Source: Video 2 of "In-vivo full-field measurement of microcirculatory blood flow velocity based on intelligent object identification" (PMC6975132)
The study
The authors build a skin microscope with 420 nm light and develop a way to find capillaries automatically in human volunteers (neural network) and measure blood flow velocity in each one (position-versus-time diagrams along the vessel).

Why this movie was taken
It is a recording of several capillaries in one field, used to compare the method with following red blood cells by eye. It shows uninjured facial skin of a living volunteer, with the probe held by a fixed bracket. There is no stain: red blood cells absorb 420 nm light strongly and appear dark on grey. Single greyscale panel, with black side borders. The camera runs at 60 frames per second; the movie's playback speed relative to real time is not stated, and many frames are repeats. No clock or scale bar is visible in the frames supplied. The film-reel logo at the end belongs to video-editing software and is not data.

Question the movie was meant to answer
Where do red blood cells move in this field, along what paths, and how does their movement compare between capillaries?

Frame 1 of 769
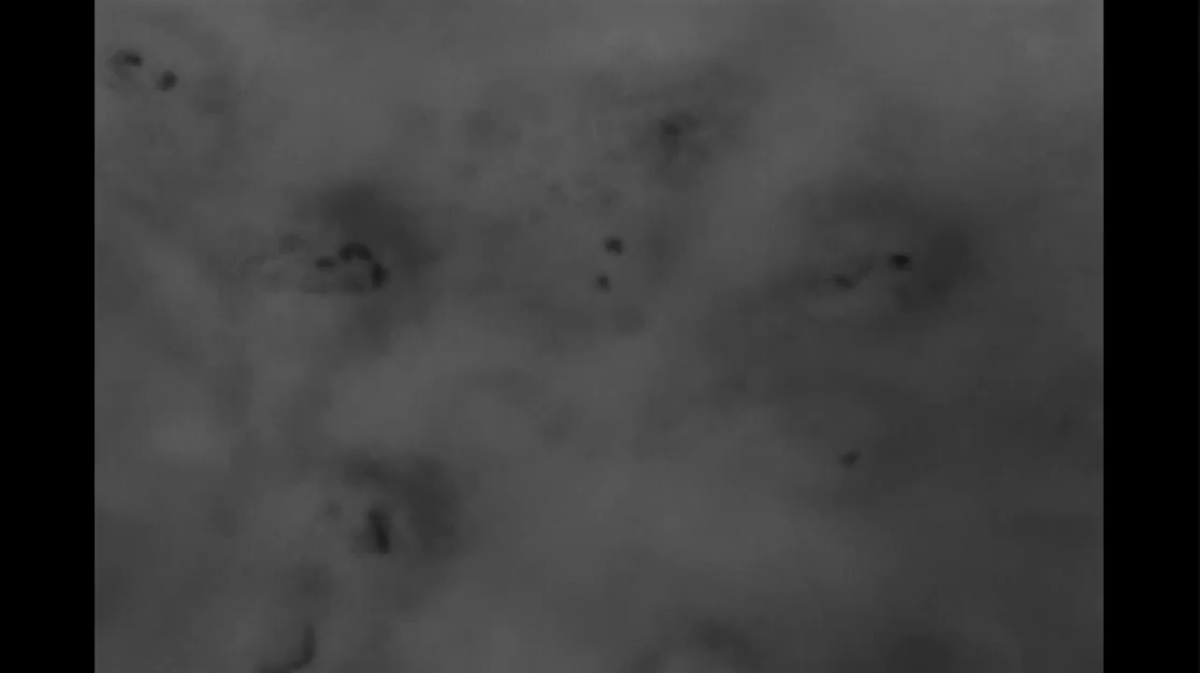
Papillary capillaries are carrying blood just beneath the epidermis of this volunteer's face. In skin generally, each dermal papilla receives a capillary loop: blood climbs one limb from a small arteriole, turns at the crest and drains down the other limb to a venule, trading oxygen, nutrients and heat on the way. The bore is about as narrow as a red cell, so cells travel in single file or short trains separated by plasma. Haemoglobin absorbs 420 nm light strongly, so the red cells supply the contrast, while plasma and the endothelial wall are nearly invisible; a vessel shows only where cells occupy it.

Here red cells fill short, scattered stretches rather than a continuous network. One group traces a curved, broken arch, probably the crest of a loop with plasma gaps; another fills a short, straight segment. Elsewhere there are paired compact spots, which could be the two limbs of one loop seen nearly end-on, or separate cells in a shallow vessel. The diffuse shadows around several groups may be deeper blood or pigment.

A single frame cannot show flow, direction or speed. The recording will test which spots advance, along what paths, and whether neighbouring capillaries are perfused alike.

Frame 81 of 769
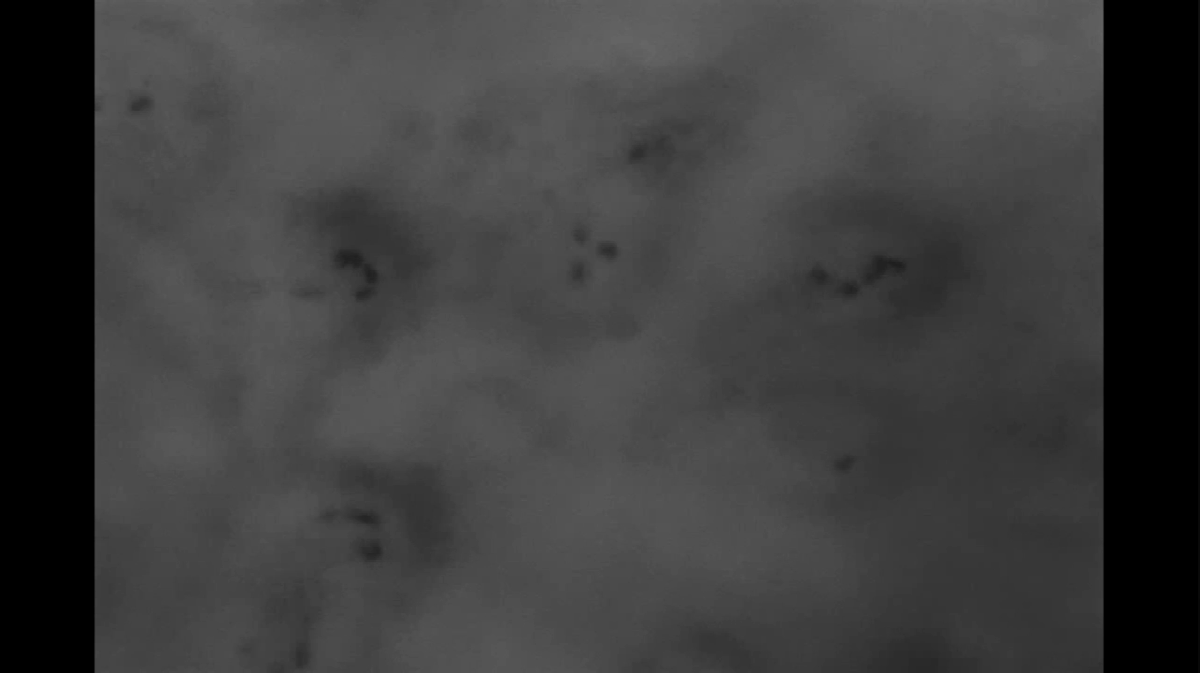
Red cells are streaming through fixed capillary paths, and each vessel already shows which way it flows. The arched vessel is a hairpin: trains enter along an upper limb, round a tight crest and leave by a lower limb. Its pace is uneven. One train creeps round the crest while the lower limb ahead of it stands empty, then quickens, and by the end cells have run out in the upper limb. The vessel below is a similar loop, fed by a short limb, with cells rounding a densely filled bend and passing over its arch into a longer limb.

The central paired spots lie on one narrow loop. Cells appear in its far limb, turn at a sharp bend and climb the near limb to the shadowed spot, covering roughly a quarter of the visible path between successive new pictures. A continuous file briefly filled the near limb and then gave way to an almost cell-free stretch. The capillary across the field alternates between a long bent train and one compact group, its cells heading toward its shadow. Such unevenness probably reflects how red cells divide at upstream branches.

One isolated spot stayed put, perhaps a stalled cell, pigment or an end-on vessel.

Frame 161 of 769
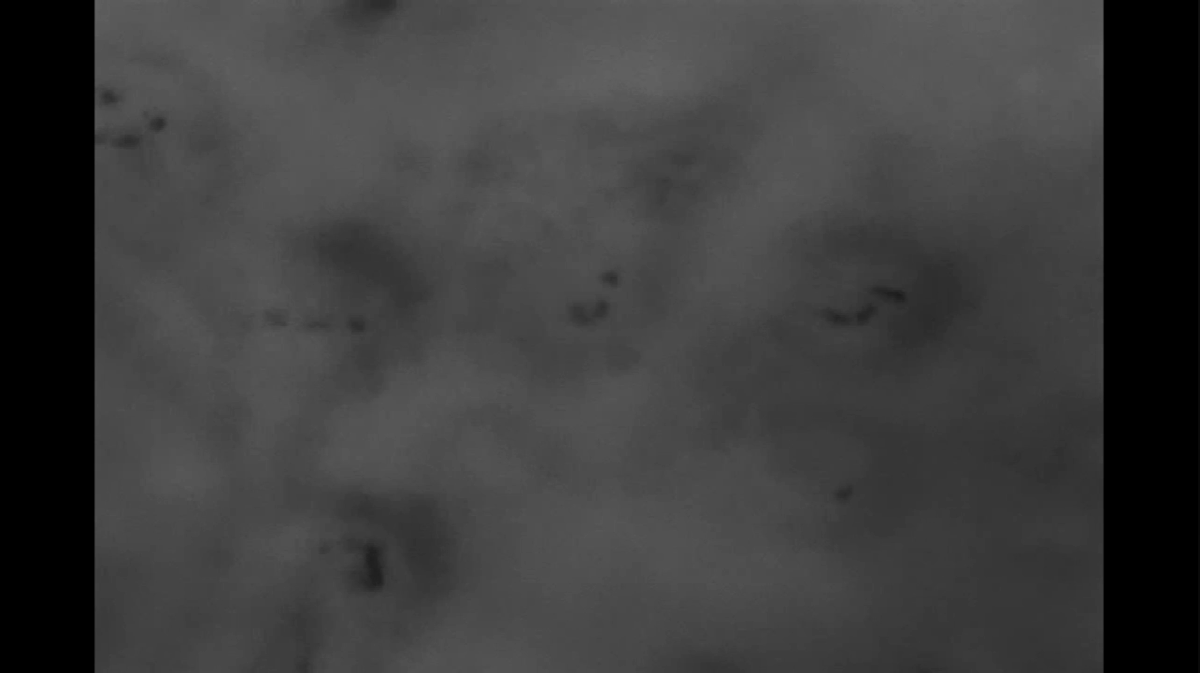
Flow in the hairpin capillary nearly stops and then resumes, while its neighbours keep moving. A train fills the crest, two separate cell groups sit in the lower limb and the upper limb is free of cells. All three creep forward, slow down and then barely advance for most of the interval, although the cells in every other vessel keep changing. Late on, the train moves off round the crest and its tail follows, leaving only a spaced file in the lower limb. The order is followed from picture to picture, so blood runs up the upper limb, round the crest and out along the lower one.

A stop confined to one loop suggests a local cause, perhaps a narrowed feeding vessel or a slow white cell upstream. White cells are transparent at this wavelength and leave a red-cell-depleted stretch downstream (PMC5871877), but none can be identified here.

The central loop empties through its shadowed stretch, and new cells then appear in the far limb, the bend and the near limb in turn. The capillary below carries cells throughout, and the one across the field breaks into isolated cells before regaining a train. A small vessel at the field's edge is also a loop, filled from its lower limb round to its upper one. The skin shifts slightly near the end, and the isolated spot moves with it.

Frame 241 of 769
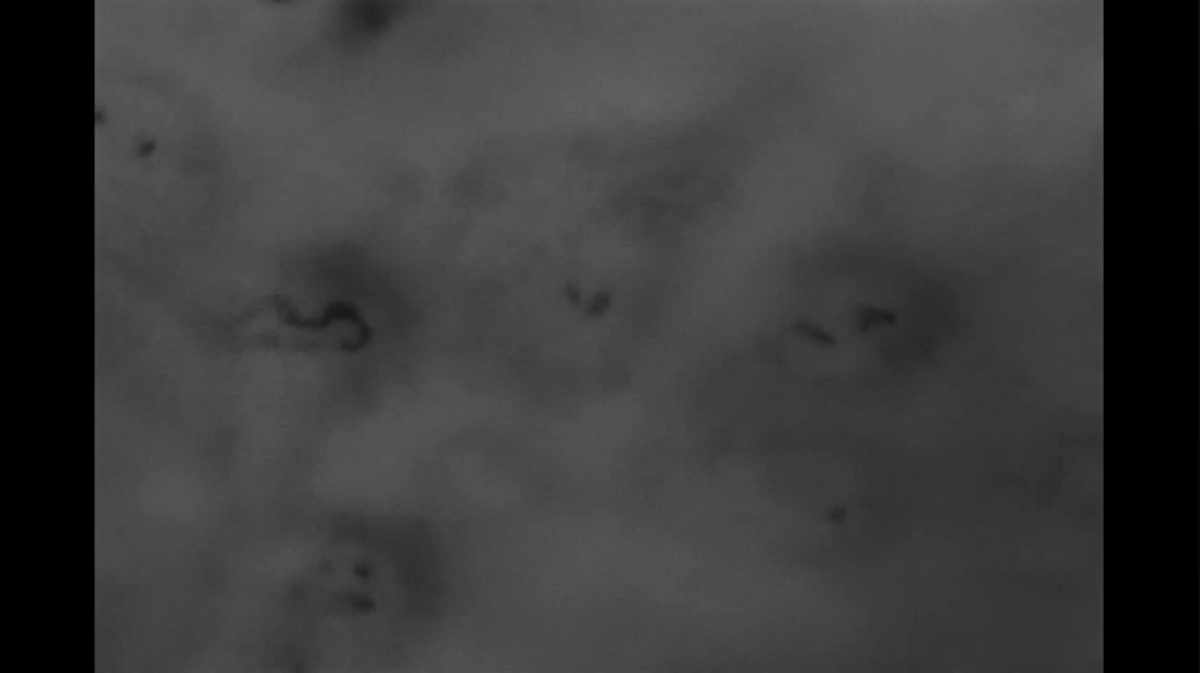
The hairpin capillary finishes draining, stands free of red cells, then takes a dense and much faster supply. The last file leaves by the lower limb. The first new cells then appear in the upper limb just before the crest, and within a few pictures both limbs and the crest are lined and stay so. The vessel therefore remained open, carrying only plasma for a moment. Emptying and refilling both run from upper to lower limb. Cells packed behind a slow white cell or a narrowed inlet could arrive in this way once it cleared, but nothing in view shows what released them.

The capillary below does the reverse, thinning from a packed bend to separate cells while the hairpin stays full. In the central loop, cells keep appearing in the far limb, rounding the bend and climbing to the shadowed spot at much the same pace as before. The capillary across the field thins to about one clear cell before short trains return, still heading toward its shadow. Flow elsewhere was unaffected by the hairpin's refilling, which favours local control or uneven sharing at upstream branches. A run of near-identical late views is one held picture, not stalled flow.

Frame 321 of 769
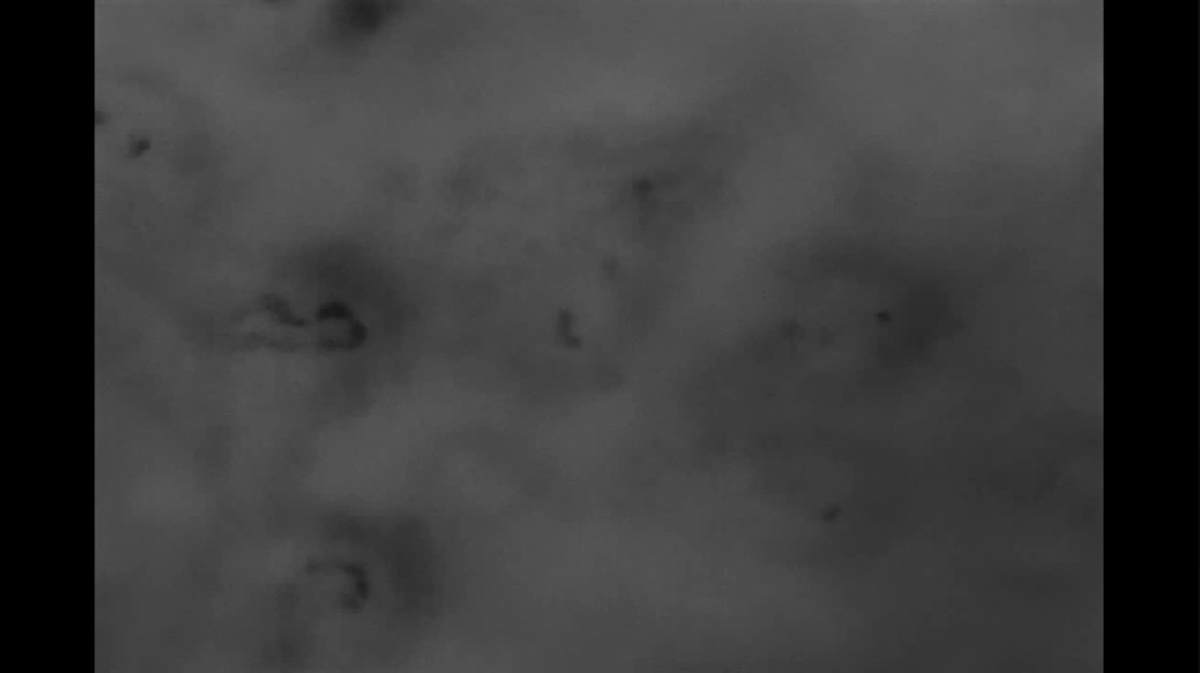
The hairpin capillary keeps a sustained red cell supply, and its cells now travel about three times as far between new pictures as they did before the near-stall. Cells occupy both limbs and the crest throughout, while short plasma gaps pass along them, most clearly in the upper limb just before the crest, so the packed vessel is flowing and not jammed. The crest stays darkest, probably because it lies nearest the surface or runs partly along the line of sight.

The capillary below recovers from separate cells to a packed bend, thins, then refills around its arch. The central loop carries only a few cells, which turn at the bend and climb toward the shadowed spot at changing spacings. Across the field, trains shrink to a cell or two, return, and end as one clear cell. Near the field's edge, another small loop alternates between single cells and short clusters.

These schedules still do not match, favouring local partitioning at branches. The central loop moves its sparse cells about as fast as the hairpin moves its dense ones, so a poorly filled vessel is not a slow one.

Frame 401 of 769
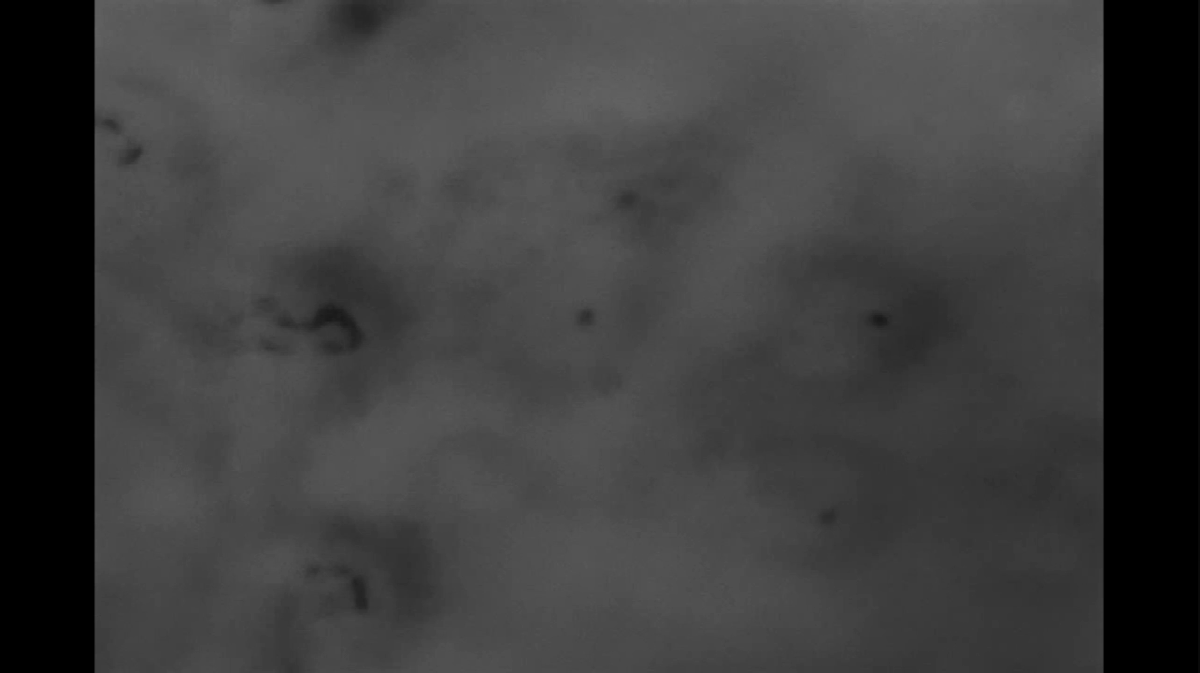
Red cell supply stays steady in the hairpin capillary and patchy in its neighbours. Both limbs and the crest of the hairpin hold cells throughout, while the plasma gaps in the upper limb change place and length, so cells are still being replaced in a well-supplied, flowing vessel.

The central capillary shows its loop most clearly here. Several cells line up around the sharp bend while a dense file occupies the shadowed stretch. The cells at the bend then climb the near limb into that stretch, leaving the bend empty. The shadowed stretch clears last, as fresh cells appear in the far limb and round the bend. Flow therefore runs from the far limb, through the turn and up into the shadow, which is probably where the vessel dives to deeper skin.

The capillary below thins from a packed bend to scattered cells, then partly refills, its cells passing over the arch into the longer limb. The one across the field swings from a long spaced train back to one cell at its shadow end. The edge loop briefly shows cells along a curve. These differences still favour uneven sharing of cells at upstream branches, which lie out of view.

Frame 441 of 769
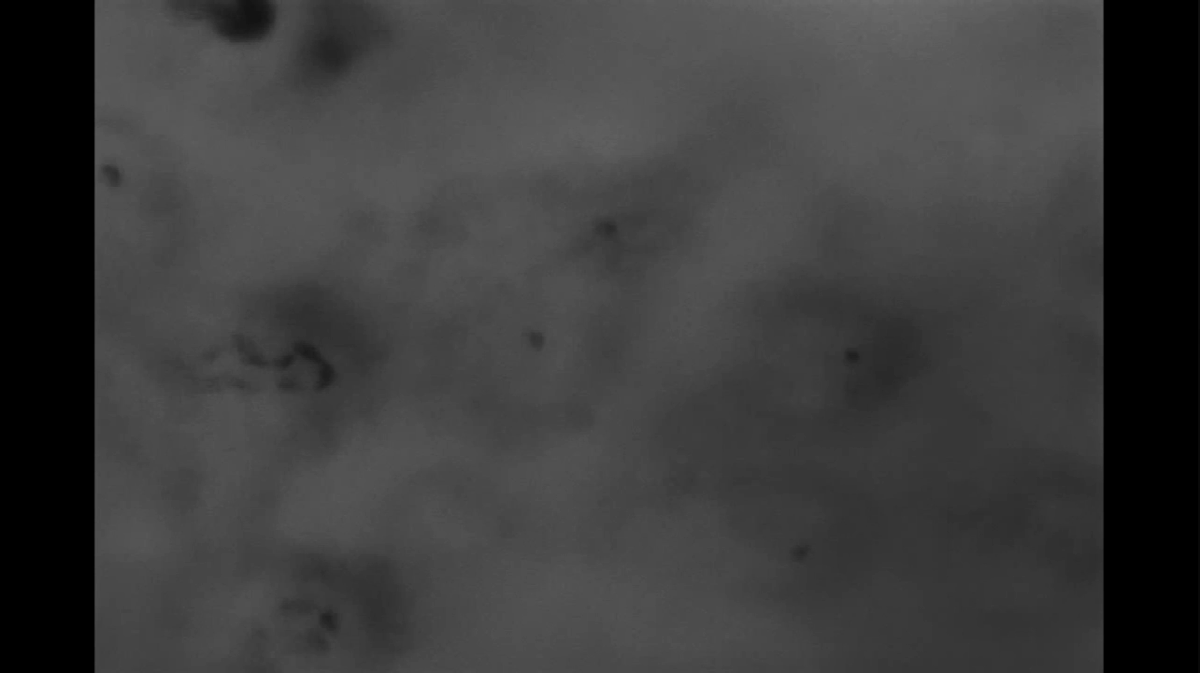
The skin slides under the probe over this interval, while red cells keep passing through the same capillary tracks. The vessels, their shadows and the isolated spot all shift together, confirming that this spot is fixed in tissue. The same slide brings in a dark rounded body, perhaps pigment or a hair follicle, so its arrival is not blood flow.

The hairpin stays well supplied: its upper limb fills continuously, opens a plasma gap before the crest, then closes it, with gaps in the lower limb afterwards, as expected for its upper-to-lower flow.

The central loop gathers three cells around its bend and sends them up the near limb into the shadowed stretch, emptying the bend. Further cells follow, and the last one sits in the far limb, the side from which cells enter the loop.

Across the field, a long train moves toward the shadow and thins to one cell at the same tissue site as before. This site was empty in between, so it is probably where the vessel turns along the line of sight, rather than a stalled cell. The capillary below ends with scattered cells.

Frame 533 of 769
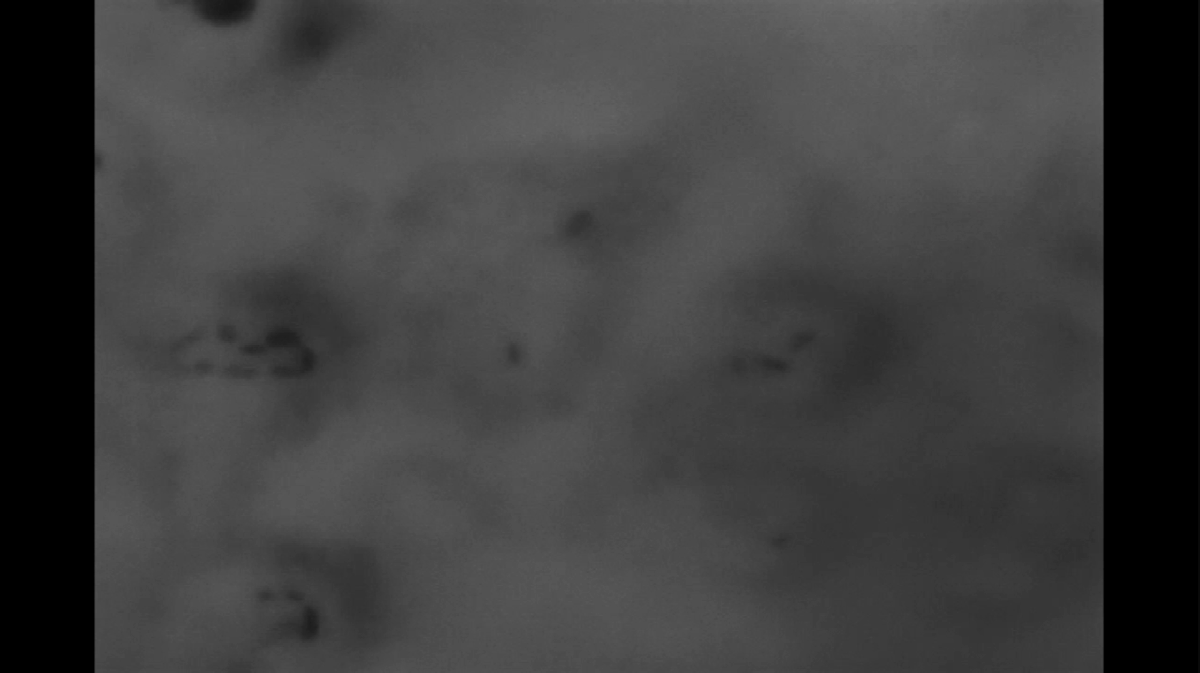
Red cells continue to reach all the capillaries, but the hairpin's supply is breaking up without stopping. Its upper limb begins as an almost continuous train, then opens a broad plasma gap while dense cells remain around the crest. It later refills with short, separated clusters, and gaps now divide the lower limb too. Plasma is probably spacing the cells out further upstream.

The central loop repeatedly takes in a few cells: some gather in the far limb and bend, climb the near limb, and reach the shadowed stretch as others enter behind them. This is the same one-way passage at much the same pace.

Across the field, the vessel nearly empties, then regains a train that fills first on the stretch away from its shadow and advances toward it. Its recurrent dark site is empty at the end, which again argues against a stalled cell. The capillary below packs, thins to about one clear cell and packs again, still out of step with its neighbours. One picture is held for a stretch late on, so the stillness there is not stasis. Skin drift carries the edge loop almost out of view.

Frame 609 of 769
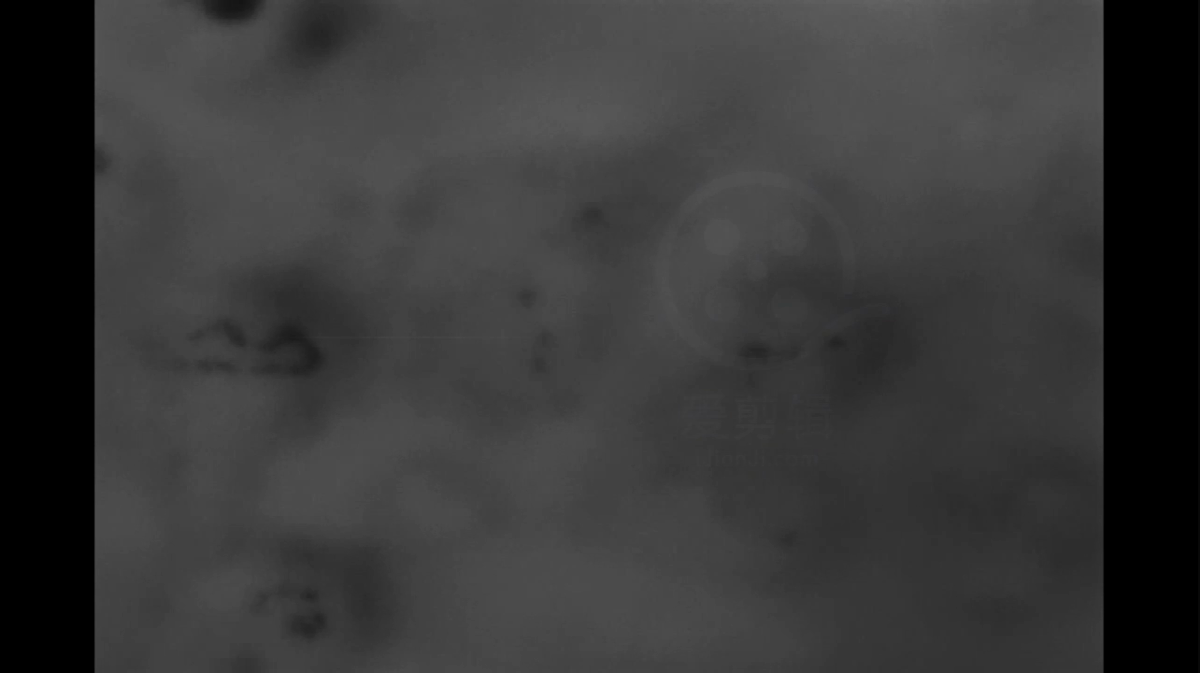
Red cells resupply the hairpin capillary, turning its broken upper limb into a nearly continuous train and outlining an undulating limb that rises, dips and climbs again into the crest. A plasma gap then opens just before the crest, closes and opens again, while cells remain around the crest and along the lower limb. Flow therefore probably continues, with uneven spacing of cells set upstream.

The central loop still takes up a few cells at a time. Cells in the far limb and bend are followed by cells in the near limb and then by a dense file in the shadowed stretch, which thins as new ones enter the loop. This fits the same climb toward the shadow, although new pictures now come at irregular intervals.

Across the field, the vessel drops to one cell beside its shadow, then regains short trains, a longer one and finally separated cells. The capillary below breaks up, refills its bend and loosens again. Their different timing still favours local partitioning at branches. The fixed isolated spot has lost about half its contrast even before the closing fade, so the paler cells reflect a softer picture and not lower haemoglobin.

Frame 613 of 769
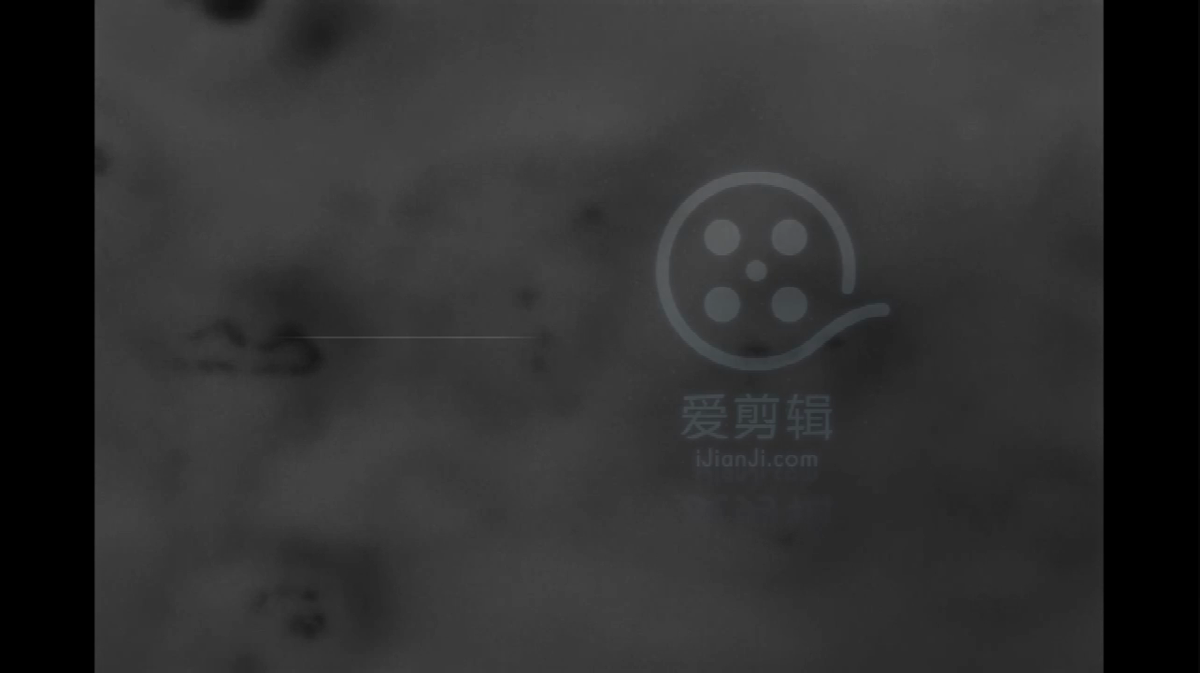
The red cells show no measurable advance in any capillary. The hairpin keeps the same clusters, with the same plasma gap before its crest; the central loop keeps its cells at the shadowed stretch and bend; and the vessel below keeps its pattern. Across the field, the two darkest groups stay where they were, while the fainter cells between them are lost under the closing fade and logo.

A simultaneous halt in independently supplied capillaries is unlikely. One camera picture is being held while it fades, as happened repeatedly earlier, so this interval says nothing about stasis, narrowing or loss of haemoglobin.

What the recording has shown so far stands: red cells follow fixed paths in one direction each, with a steady late supply in the hairpin and a sparser, fluctuating one in the central and opposite vessels. Uneven sharing at unseen upstream branches remains a likely cause of that difference.

